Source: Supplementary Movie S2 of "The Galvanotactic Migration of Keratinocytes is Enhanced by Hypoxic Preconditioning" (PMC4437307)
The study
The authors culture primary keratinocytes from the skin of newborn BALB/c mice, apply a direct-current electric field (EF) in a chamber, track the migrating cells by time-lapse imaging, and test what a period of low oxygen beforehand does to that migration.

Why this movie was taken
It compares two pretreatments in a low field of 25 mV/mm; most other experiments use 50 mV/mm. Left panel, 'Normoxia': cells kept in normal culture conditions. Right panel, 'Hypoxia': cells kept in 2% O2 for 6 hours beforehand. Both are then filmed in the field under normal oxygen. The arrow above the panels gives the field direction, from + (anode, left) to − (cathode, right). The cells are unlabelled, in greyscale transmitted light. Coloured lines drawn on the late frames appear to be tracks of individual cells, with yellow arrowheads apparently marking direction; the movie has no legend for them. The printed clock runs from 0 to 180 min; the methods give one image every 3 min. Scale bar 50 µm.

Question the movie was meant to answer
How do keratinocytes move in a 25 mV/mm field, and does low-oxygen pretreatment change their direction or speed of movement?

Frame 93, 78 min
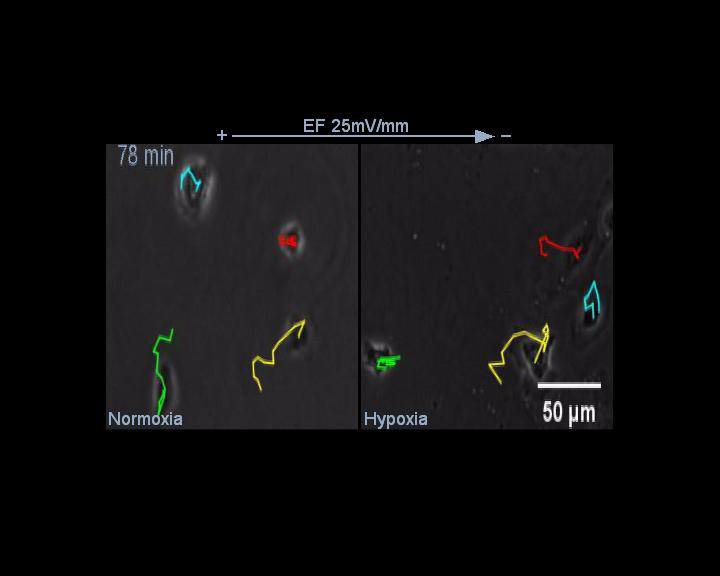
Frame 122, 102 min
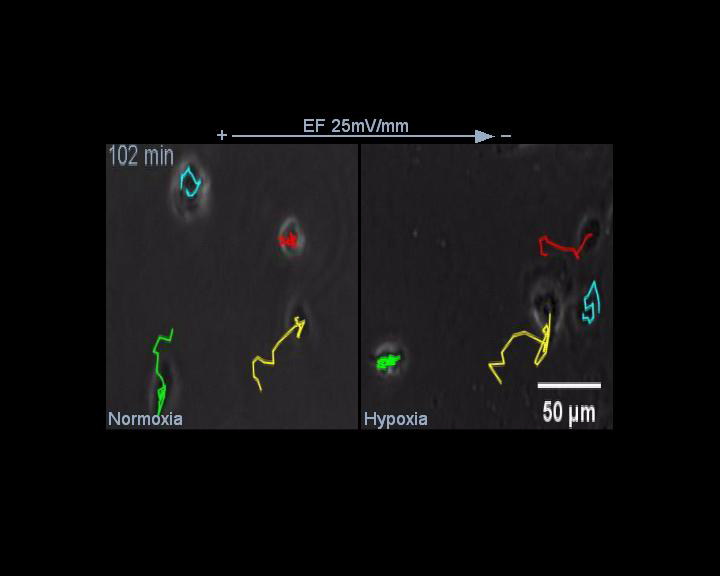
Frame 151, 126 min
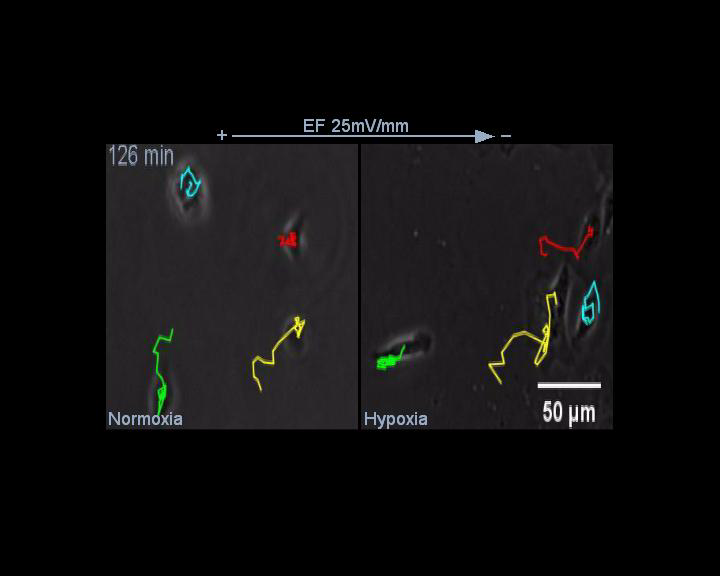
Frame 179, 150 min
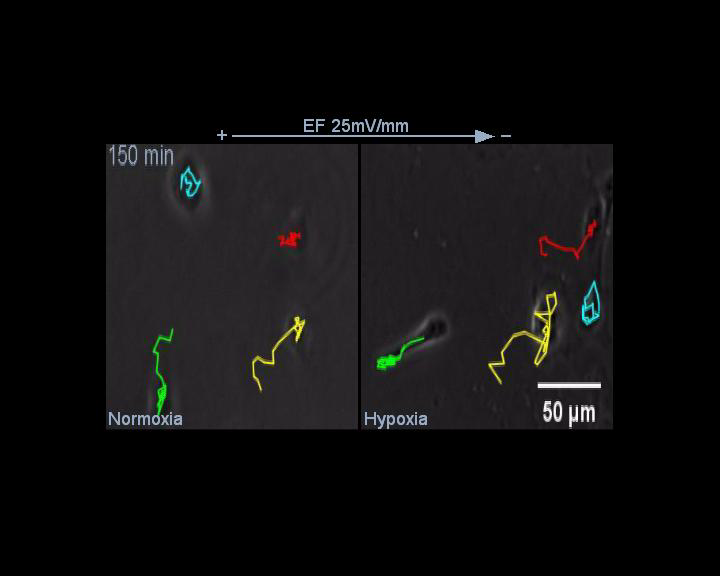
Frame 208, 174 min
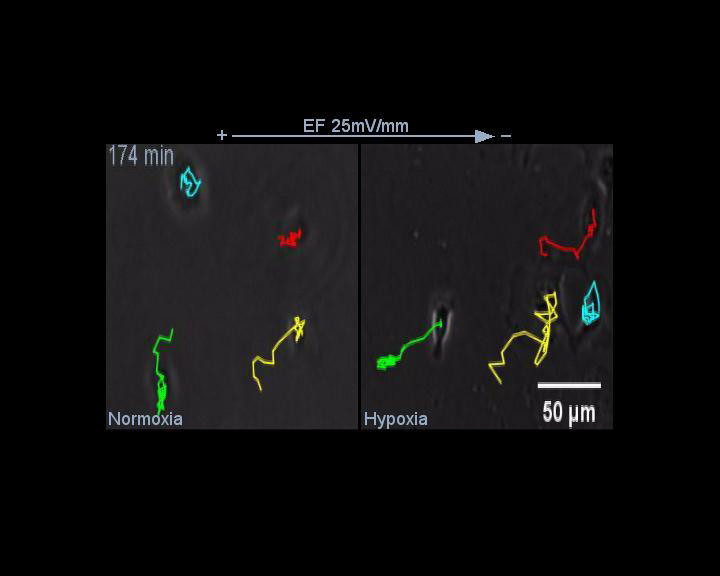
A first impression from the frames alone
Long local shuttling along the field axis, then one nearly straight run and an abrupt stop. Seen: until about 114 min the track folds repeatedly over a short segment lying mainly along the field axis while the cell stays compact. The cell then elongates, runs obliquely cathodeward until about 162 min with little turning, stalls across the field and rounds by 177 min. Inference: this looks like switching between discrete states (symmetric shuttling, polarized running, arrest) rather than a graded response to a constant cue. Shuttling along the field axis could mean the axis is sensed before the sign of the field is decisive, but one cell cannot separate that from its initial elongation along this axis.

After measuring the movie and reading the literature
A skin cell rocks in place, then runs
One low-oxygen-pretreated skin cell rocked in place for almost two hours and then crawled toward the negative electrode; staying and shuttling in place also occur in this paper's cells without a field, so this one cell gives no evidence that it first read the field's axis.

The decisive tests cannot be run here: waiting times and shuttling axes at 25 mV/mm against a matched no-field control, a state model over many cells, and an actin or PI3K reporter. What follows rests on 1 of the 8 traced cells, plus counts from two other movies.

That cell, pretreated with low oxygen, stays near its starting point for almost two hours and then crawls toward the cathode. To 114 min its traced position keeps within 23 by 15 px, and independent centroids reverse repeatedly after drift correction. The reversals are secure; their axis less so. The overlay and one segmentation lie along the field, but two others give an oblique axis. The cell puts out protrusions to both sides, so it is not compact throughout.

The run also needs correcting. The movie is stretched about 1.5-fold vertically, so the path is only about 25 degrees off the field. The cell lengthens from 114 min, its traced position hardly moves from 126 to 138 min, and most displacement comes at 144-162 min, ending with tail release. After a 12-min stall the last step is as long as a run step, so arrest is not shown.

Sensing of the field axis before its sign is not supported. The cell already lay along that axis at time zero. Of 7 isolated no-field cells, 2 stayed within 11 um to 108 min and a third shuttled on a narrow line across the would-be axis; in a 50 mV/mm field one cell shuttled mainly across the field. Dwelling is not special to hypoxia: 2 of the 4 normoxic cells here also dwelt.

Some measurements go against a plain reading. Neither no-field dweller ran by 180 min, and only one other dwell-then-run cell was found, in Movie S1, so an effect of field or hypoxia on release is not excluded. A 24-min rhythm passes AR(1) surrogates (p = 0.023 and 0.002 by two segmentations), but it is post hoc, and 0 of 2 well-tracked no-field cells shows it.

The best explanation, inferred, is ordinary intermittent migration with competing protrusions; alternating protrusions before a decision are known in other cells. Figure 3D-F draws this cell's short and then long track. Figures 1 and 4 plot other populations, including no-field cells that stay near the origin. No figure viewed analyses waiting or shuttling. What remains is a single-cell example of a known kind.

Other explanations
1. Field axis sensed before its sign: about 5%. For: 1 cell rocks mainly along x, then runs cathodally. Against: initial x elongation; 1 no-field cell and 1 cell at 50 mV/mm shuttle across that axis; two segmentations give an oblique axis.
2. Discrete states rather than graded persistence: cannot be told from one transition. Speed steps from about 0.3 to 1.5 um/min, but tail release can do that. About 25% that a state model would fit better; a known kind of behaviour.
3. Tracing noise or drift as the whole cause: under 5%. Two segmentations agree on reversals after drift correction. Inpainted overlay and edge cropping may distort size and axis.
4. Intrinsic rhythm near 24 min: about 8%. For: drift-corrected autocorrelation recovers to 0.30 (a check centroid, AR(1) p = 0.023) or 0.53 (a check centroid, p = 0.002). Against: post hoc, 3-4 cycles, 1 cell; the third tracker gives 0.3; 0 of 2 no-field cells tracked in all 61 images recovers at 24 min (-0.4 and -0.3).
5. Rounding as mitosis, detachment or damage: open for the last 3-6 min.

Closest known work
Nearest opened: PMC12757058 (passages opened): seesaw oscillations of competing protrusions before directional decisions in branched endothelial cells and macrophages on networks. Same: alternating protrusions before one wins. Differs: cell type, patterned substrate, no field.
PMC4437307 (source, opened): same cell in Fig 3D-F; drawn, not analysed.
PMC8942472 (passages opened): fields act on polarity via cortical waves in 5-10 min in Dictyostelium. Differs: organism, 20 V/cm, minutes not hours; no axis-before-sign claim in passages read.
PMC3608730 (passages opened): path persistency and long-axis orientation of fibroblasts in fields. Differs: cell type, confinement.
PMC10881163 (abstract only): persistent keratinocytes versus discontinuous fibroblasts with abrupt tail retraction.
PMC9563996 (abstract only): spontaneous mode switching in mutant Dictyostelium.
Left as new: only a single-cell description in a weak field after hypoxia; no tested mechanism.

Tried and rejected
Automatic tracking of comparison cells rejected as a population test: several tracks jumped to text, neighbours or overlay; overlay extents used instead. Of the 2 no-field cells kept for rhythm, neither shows it. Tracks that touch or share hues were not counted; four no-field normoxic cells in a cluster were left out. First scale-bar reading was clipped, corrected in a check. Drift (about 4 px x, 8 px y) and held frames do not explain the reversals. The 24-min period is kept only as weak.

